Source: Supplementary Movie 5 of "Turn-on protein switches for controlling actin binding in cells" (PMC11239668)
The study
The authors build genetically encoded proteins (CASTs) in which a short actin-binding peptide is held constrained or hidden, and is designed to be released by a peptide, a small molecule or light. They test these in cultured cells. In the light-based version (optoCAST), an AsLOV2 domain is meant to cover the peptide in the dark and expose it under blue light.

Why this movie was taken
It tests a dimeric optoCAST, designed as a light-controlled actin crosslinker, in a tissue-like setting. The cells are an island of live MDCK II epithelial cells expressing dOptoABS: a self-dimerizing peptide, mCherry, LOV2 and the actin-binding sequence (ABS) of ZO-1. The single greyscale confocal channel is presumably the mCherry tag, so it shows where the construct is; there is no separate actin marker. Blue light was pulsed every 2.5 s, with an image after each pulse. The description says 8 min; the printed clock runs from 00:00:00 to 00:08:57. Any frames before light are not marked. Scale bar 10 µm.

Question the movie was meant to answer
What happens to the distribution of the construct, and to the cells of the island, during blue-light pulsing?

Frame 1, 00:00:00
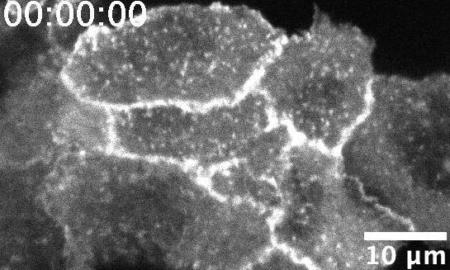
These MDCK II cells form an epithelial island, held together by junctions whose cytoplasmic faces are lined with actin. ZO-1 normally links tight-junction proteins to that actin; dOptoABS borrows only its actin-binding sequence. In the dark, LOV2 should cover this peptide. Blue light unfolds LOV2's Jα helix in well under a second (PMC11324726), which should free the peptide, and because the construct dimerizes, each pair could then bridge two filaments. The experiment asks whether repeated pulses drive the construct from cytosol onto cortical actin, and whether the added crosslinking alters junctions or cell shape.

At the start the construct is already far from uniform. It is concentrated along most cell–cell contacts and where several cells meet, while the free edge, including a spiky protrusion, is mostly dimmer. A diffuse cytoplasmic pool remains, and many cells carry scattered puncta, probably actin-rich microvilli or small cortical patches, though aggregates are possible. Expression seems to vary between cells. The small cells in the middle have crooked, broken outlines, whereas the large cell at the island's margin has smooth, continuous contacts.

This early enrichment probably precedes any light effect. In the study's movies of light-controlled Lifeact constructs, the signal starts nearly diffuse and actin structures emerge over minutes of pulsing, so one pulse is unlikely to have built these junctions, although the ZO-1 peptide may behave differently. Leaky binding in the dark is one explanation; two cortices lying side by side also brighten contacts. Later change therefore matters more than this pattern, and because the brightest contacts are already clipped, part of any gain would be hidden.

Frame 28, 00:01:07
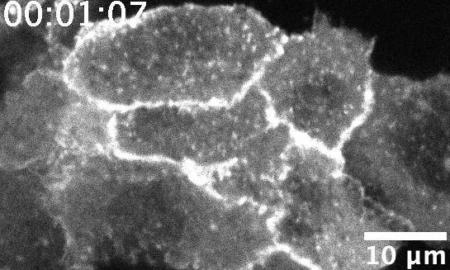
Several junctions thicken over the first minute, but the island as a whole does not move construct from cytosol to cortex. Around the elongated cell below the large marginal cell, contacts become smoother, and the long contact beneath it and the spiky cell's lower contact widen by roughly a fifth. Its short end contact strengthens within about half a minute as a dim gap opens where it met the marginal cell's contact, and a nearby multicellular vertex builds into a compact bright cluster. Other junctions go the other way: the contact between the marginal and spiky cells thins from about 1.0 to 0.85 µm, the crooked contact at the right of the island dims and fragments, and outlines between the small central cells become less distinct.

The cytosolic pool does not fall, as it should if recruitment were draining it. It rises a few per cent overall, and by about 14% in the small cell beside the elongated cell's end, while puncta over the marginal cell thin out. LOV2 opens far faster than these changes, so the slower step could be dimers accumulating locally on actin. A small focus change would brighten cytosol and thicken contacts together; bleaching would not.

Smoother contacts need not mean a tenser cortex. In MDCK cells, wavy tight junctions depend on myosin pulling on them, and blocking myosin straightens them (PMC10202830). The cells largely keep their positions.

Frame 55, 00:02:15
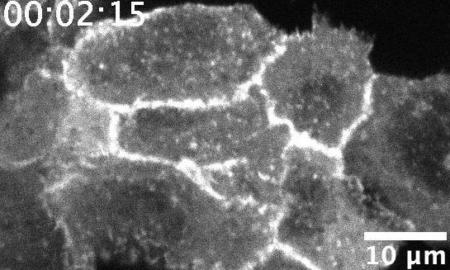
The junctional cortex is now mostly reorganizing, with contacts straightening and joining at sharper vertices rather than brightening everywhere. The elongated cell's end contact becomes a straight bar with an angular lower corner, and the dim gap where it met the marginal cell's contact largely closes, so that gap was transient rather than lasting separation. At this cell's other end, the neighbouring contact also links up with the marginal cell's contact. Below the central cells, a kinked contact pulls into a nearly straight line, while the dense multicellular cluster thins into narrower strands.

This gradual change over about a minute could come from crosslinked actin cables tightening under endogenous myosin, since dOptoABS has no motor, or from ordinary junction remodelling. Two other readings are as good. In MDCK cells the tight junction is wavy because myosin pulls on it, whereas the adherens belt below it is straight (PMC10202830), so straightening could also mean less sideways pull, or a section that has slipped toward the belt. A section change is plausible: puncta over the spiky cell thin out further, and the nuclear shadow of the cell below it deepens.

The marginal cell's far-end contact stays broad and patchy, and dark pockets widen slightly along the fragmented contact at the island's right, possibly local separation or ruffling out of focus.

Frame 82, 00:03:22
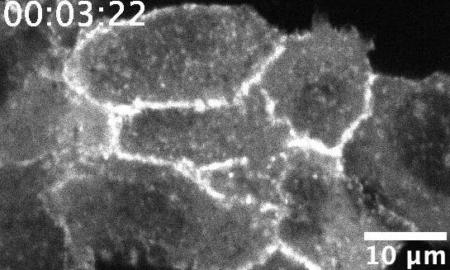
The junctional network keeps remodelling without gaining much construct: cytosol and contacts dim together by less than a tenth, as bleaching would do, so local rearrangement of the cortex now dominates. The marginal cell shows this best. Its wavy contact with the spiky neighbour straightens into a smooth diagonal, and its rounded far end becomes more angular, with a straight flank running into the vertex with the elongated cell. At that vertex, the construct fills the corner as a wedge by about 2:50. The elongated cell's end contact then turns rougher and more beaded, so its earlier straight bar was not a stable endpoint.

A wedge filling the vertex fits crosslinked actin gathering where tensed cables meet, but the straightening itself does not settle the sign of the force, and ordinary myosin-driven remodelling remains possible.

Elsewhere, continuity is lost. The link noted earlier at the elongated cell's other end has dimmed and reopened, and the small central cells' outlines break into beads, either from patchy actin or from contacts tilting out of focus. Puncta over the marginal and spiky cells persist in this minute, so whatever removed many of them earlier has paused. The cells still hold their places.

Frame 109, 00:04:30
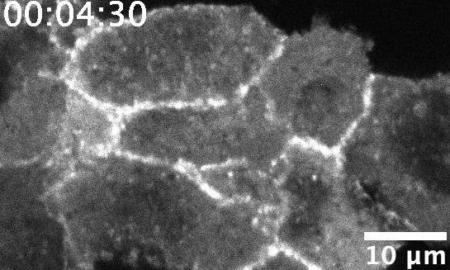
The construct is now being lost from some junctions while others hold it. The clearest loss is at the contact between the elongated cell and its spiky neighbour, which keeps its contrast until about 4:00 and then fades from a thick line to a faint, patchy trace in half a minute. The spiky cell's contact with the marginal cell also thins and dims. Nearby, the oblique contact below the central cells stays strong and becomes a cleaner, more continuous strand, though the side branch from it thins.

Uniform bleaching would not produce this contrast. Local actin disassembly or unbinding could, as could contacts tilting out of a drifting focal plane; the loss of most of the spiky cell's remaining puncta and its clearer nuclear outline make drift plausible.

At the vertex with the elongated cell, the wedge thins into distinct arms. The marginal cell's far end gains a sharper spur toward its neighbours while part of its border shifts inward by up to about 1 µm, which could be cortex drawn into the vertex or a sloping wall cut at a lower level. The other cells show no net contraction. At the island's right the dark pockets draw into a slit, but its core darkens and its dark area does not shrink, so local separation there is not ruled out.

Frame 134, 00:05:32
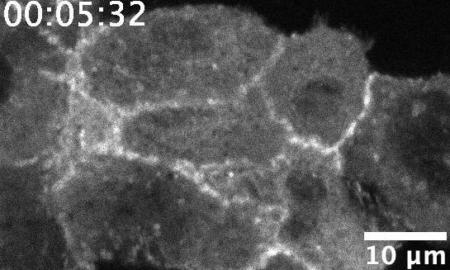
The construct becomes markedly less junctional across much of the island, which could mean release from actin but is at least partly a change in the optical section. The marginal cell's contacts with the elongated and spiky cells lose about half their excess over cytosol within the minute and turn beaded without broadening, and the strand below the central cells dims. The cytosol falls by only about 6%, so bleaching alone cannot explain this. Blue pulses continue, so LOV2 returning to its dark state is an unlikely cause.

Several changes point to a section that has slipped below the apical junctions, where contacts are probably less actin-rich. Surface puncta fade further over the marginal cell. At its far end, one border line fades while another appears about 2 µm inside it, as expected when a sloping lateral wall is cut lower down, although real retraction of that end is possible.

Contact between the elongated and spiky cells stays faint but is now a continuous beaded line, so its earlier fading was not junction loss. The spiky cell's contact with its right-hand neighbour keeps its contrast, again arguing against uniform bleaching. At the island's right the dark slit reopens as a streaked patch of about 3.5 µm², possibly separating, ruffled or overlapping edges. Elsewhere the cells stay joined.

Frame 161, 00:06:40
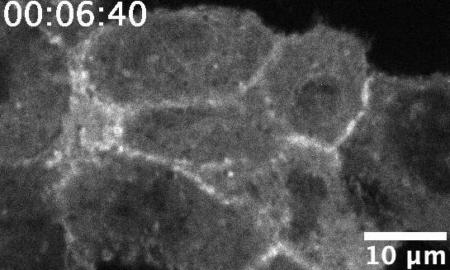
The junctional cortex is still sorting into straight, continuous stretches and fading ones, while total junctional construct does not rise. The spiky cell's lower contact changes from a beaded line to a smooth bar, and its contact with the right-hand neighbour thins into straighter segments. At the three-way vertex below the central cells, the arch over a neighbouring cell sharpens into a peak, much as it was a minute or two before, while the contact running up from that vertex has almost vanished. Such a reversible sharpening could reflect a changing pull on the vertex, or a slightly different section through it. The strand below the central cells persists as a thin line.

Construct persists in a compact cluster at the elongated cell's end contact, while the adjoining border of the marginal cell blurs and its corner rounds. The beaded line between the elongated and spiky cells fades again, and the small central cells' outlines grow diffuse.

Crosslinked actin under endogenous myosin tension could explain the straight stretches, but not on this evidence alone. The spiky cell's nuclear rim is clearer, so a shifting optical section, plus some bleaching, probably accounts for part of the fading. Most cells neither separate nor contract, but at the island's right the dark patch along the broken contact grows from about 3.5 to 5 µm².

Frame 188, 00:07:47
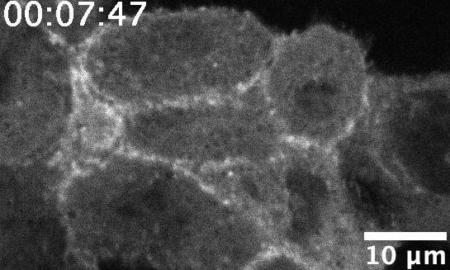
The main change is at the island's right, where the dark patch along the broken contact doubles within the minute, from about 5 to 11 µm², and its core falls to roughly an eighth of the neighbouring cytosol. That is nearly as dark as cell-free ground, so in this section the two cells have probably drawn apart there, unless a cell-free space below the junction is coming into focus.

Cell cortices elsewhere take on rounder outlines. The bright cluster at the elongated cell's end spreads within about 35 seconds into a smooth arc around the small neighbouring cell, which bulges toward it. The marginal cell's border resolves beside this arc as a second line with a thin dim gap between them, and from about 7:15 a short dark slit also opens where the marginal cell meets the spiky cell. The spiky cell becomes rounder, its right-hand contact turns beaded, and its lower contact shrinks to a shorter bar.

Rounding and slits fit cortical tension outweighing adhesion locally, perhaps with crosslinked actin helping to carry load. A focal plane cutting each cell lower down, where lateral walls are less tightly apposed, could look the same, so detachment is not proven. At the three-way vertex below the central cells the peak relaxes into a rounded arch, which weakens the idea of sustained pulling there. Faint paired lines appear at the right-hand neighbour's border, possibly overlapping edges. Despite continued pulses, the construct shows no general junctional gain.

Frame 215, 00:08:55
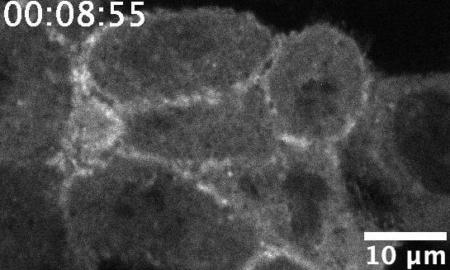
The cortices of neighbouring cells now stand apart as separate lines at several contacts, while most vertices still hold. Between the marginal cell and the small cell beside it, the thin gap that had already opened deepens over about half a minute and then stays. The slit between the marginal and spiky cells does the same, darkening until about 8:25 and then holding at roughly half the surrounding signal. Over the minute the small cell's smooth arc sharpens into a blunt point toward the elongated cell, so its rounding was brief. Cortical tension pulling paired membranes apart between adhesive spots could produce such slits, as could a lower section through the lateral contacts, where intercellular spaces are often wider. At the island's right the large dark patch stays at about 11 µm², so its expansion has stopped.

The strand below the central cells breaks down to one short bright segment, and the spiky cell keeps a strong bar below. The right-hand neighbour's paired lines fade.

Overall, this movie supports early, local junctional thickening followed by uneven cortical remodelling and late local gaps, not sustained recruitment or island-wide contraction. Without a dark control or actin marker, crosslinking cannot be separated from ordinary junction dynamics.

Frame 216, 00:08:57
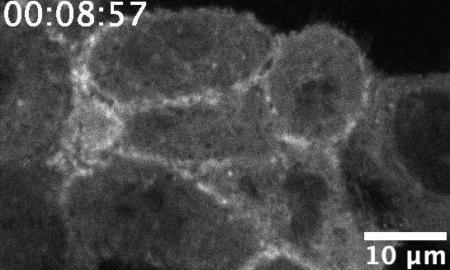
The island does not visibly change across this last pulse, as expected if the construct is near a steady lit state. AsLOV2 typically takes tens of seconds to return to its dark form, so pulses every 2.5 s should keep most of it open, and one more pulse should release little extra actin-binding peptide. Actin rearrangement showed up earlier over tens of seconds, too slow to register here.

The same structures persist in both frames: the dim slit between the marginal cell and the small pointed cell beside it, the beaded slit by the rounded spiky cell, that cell's strong lower bar, and the short segment below the central cells. The slits are therefore not single-frame noise, though whether they are true intercellular spaces or reflect a lower optical section remains open. Small brightness differences along these contacts are within frame-to-frame flicker. The movie ends with the cells still joined and the construct unevenly junctional.

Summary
DOptoABS pairs two copies of the ZO-1 actin-binding sequence. Blue light should open LOV2 and let each dimer bridge actin filaments. At 00:00 the construct already lines most junctions, with cytoplasmic signal and surface puncta. By 01:07–02:15 several contacts around the elongated cell become thicker, smoother and straighter, while the contact between the marginal and spiky cells thins and the crooked contact at the island's right fragments. The cytosolic pool does not drop in the first minute. Until about 04:00 the junctions keep remodelling with no clear overall gain over cytosol. Between about 04:10 and 05:30 many contacts lose roughly half their excess while the cytosol barely dims, puncta fade further and the marginal cell's far border appears about 2 µm further in; a lower optical section probably explains much of this. After that, gaps emerge: the dark patch at the island's right grows from about 3.5 µm² (05:32) to 11 µm² (07:47), the spiky cell rounds, and slits open beside the marginal cell and persist to 08:57. The island neither disperses nor contracts overall.

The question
The movie answers this partly. Early in pulsing, construct builds up at some junctions (00:00 versus 01:07), but others lose it, the island-wide contact-to-cytosol ratio does not clearly rise, and by 05:32 most junctions are dimmer than at the start. This differs from the study's dimeric Lifeact movie, where actin structures emerge from a nearly diffuse signal over minutes; here much of the pattern exists from the first frame, and clipped contacts could hide a modest gain. Most cells stay joined while contacts straighten, some fragment, and local gaps appear late. Whether light-driven crosslinking causes any of this is not shown. There is no marked dark period, binding-dead control or actin marker. Focal drift and bleaching could explain much of the later loss, and a focus change could contribute to the early thickening.

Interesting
First, the crooked contact at the island's right loses its line by 02:15, and its dark patch enlarges after 04:00, doubling between 06:40 and 07:47 until its core is nearly as dark as cell-free ground. Crosslinking might open weak junctions, light damage might, or a lower section might reveal a space already there. I am fairly sure of the change, unsure of the cause. Z-stacks with labelled E-cadherin and a membrane dye, with and without pulses, would test this.

Second, surface puncta disappear in steps while cytoplasmic signal remains, over the spiky cell mostly in the first two minutes and again around 04:00, over the marginal cell more gradually. If they are microvilli, their actin may be dismantled; drift is at least as likely. Confidence is low. Ezrin and LifeAct imaging in z-stacks, with an mCherry-only bleaching control, would help.

Third, contacts straighten early and slits open late. Straightening is ambiguous in these cells: MDCK tight junctions are wavy because myosin pulls on them and straighten when myosin is blocked (PMC10202830), so a crosslinked cortex could be tenser or less able to pull sideways. The slits and the spiky cell's rounding are fairly clear; the force behind them is a guess. Laser ablation of junctions, blebbistatin and a monomeric or non-binding optoABS would separate myosin, crosslinking and light damage.

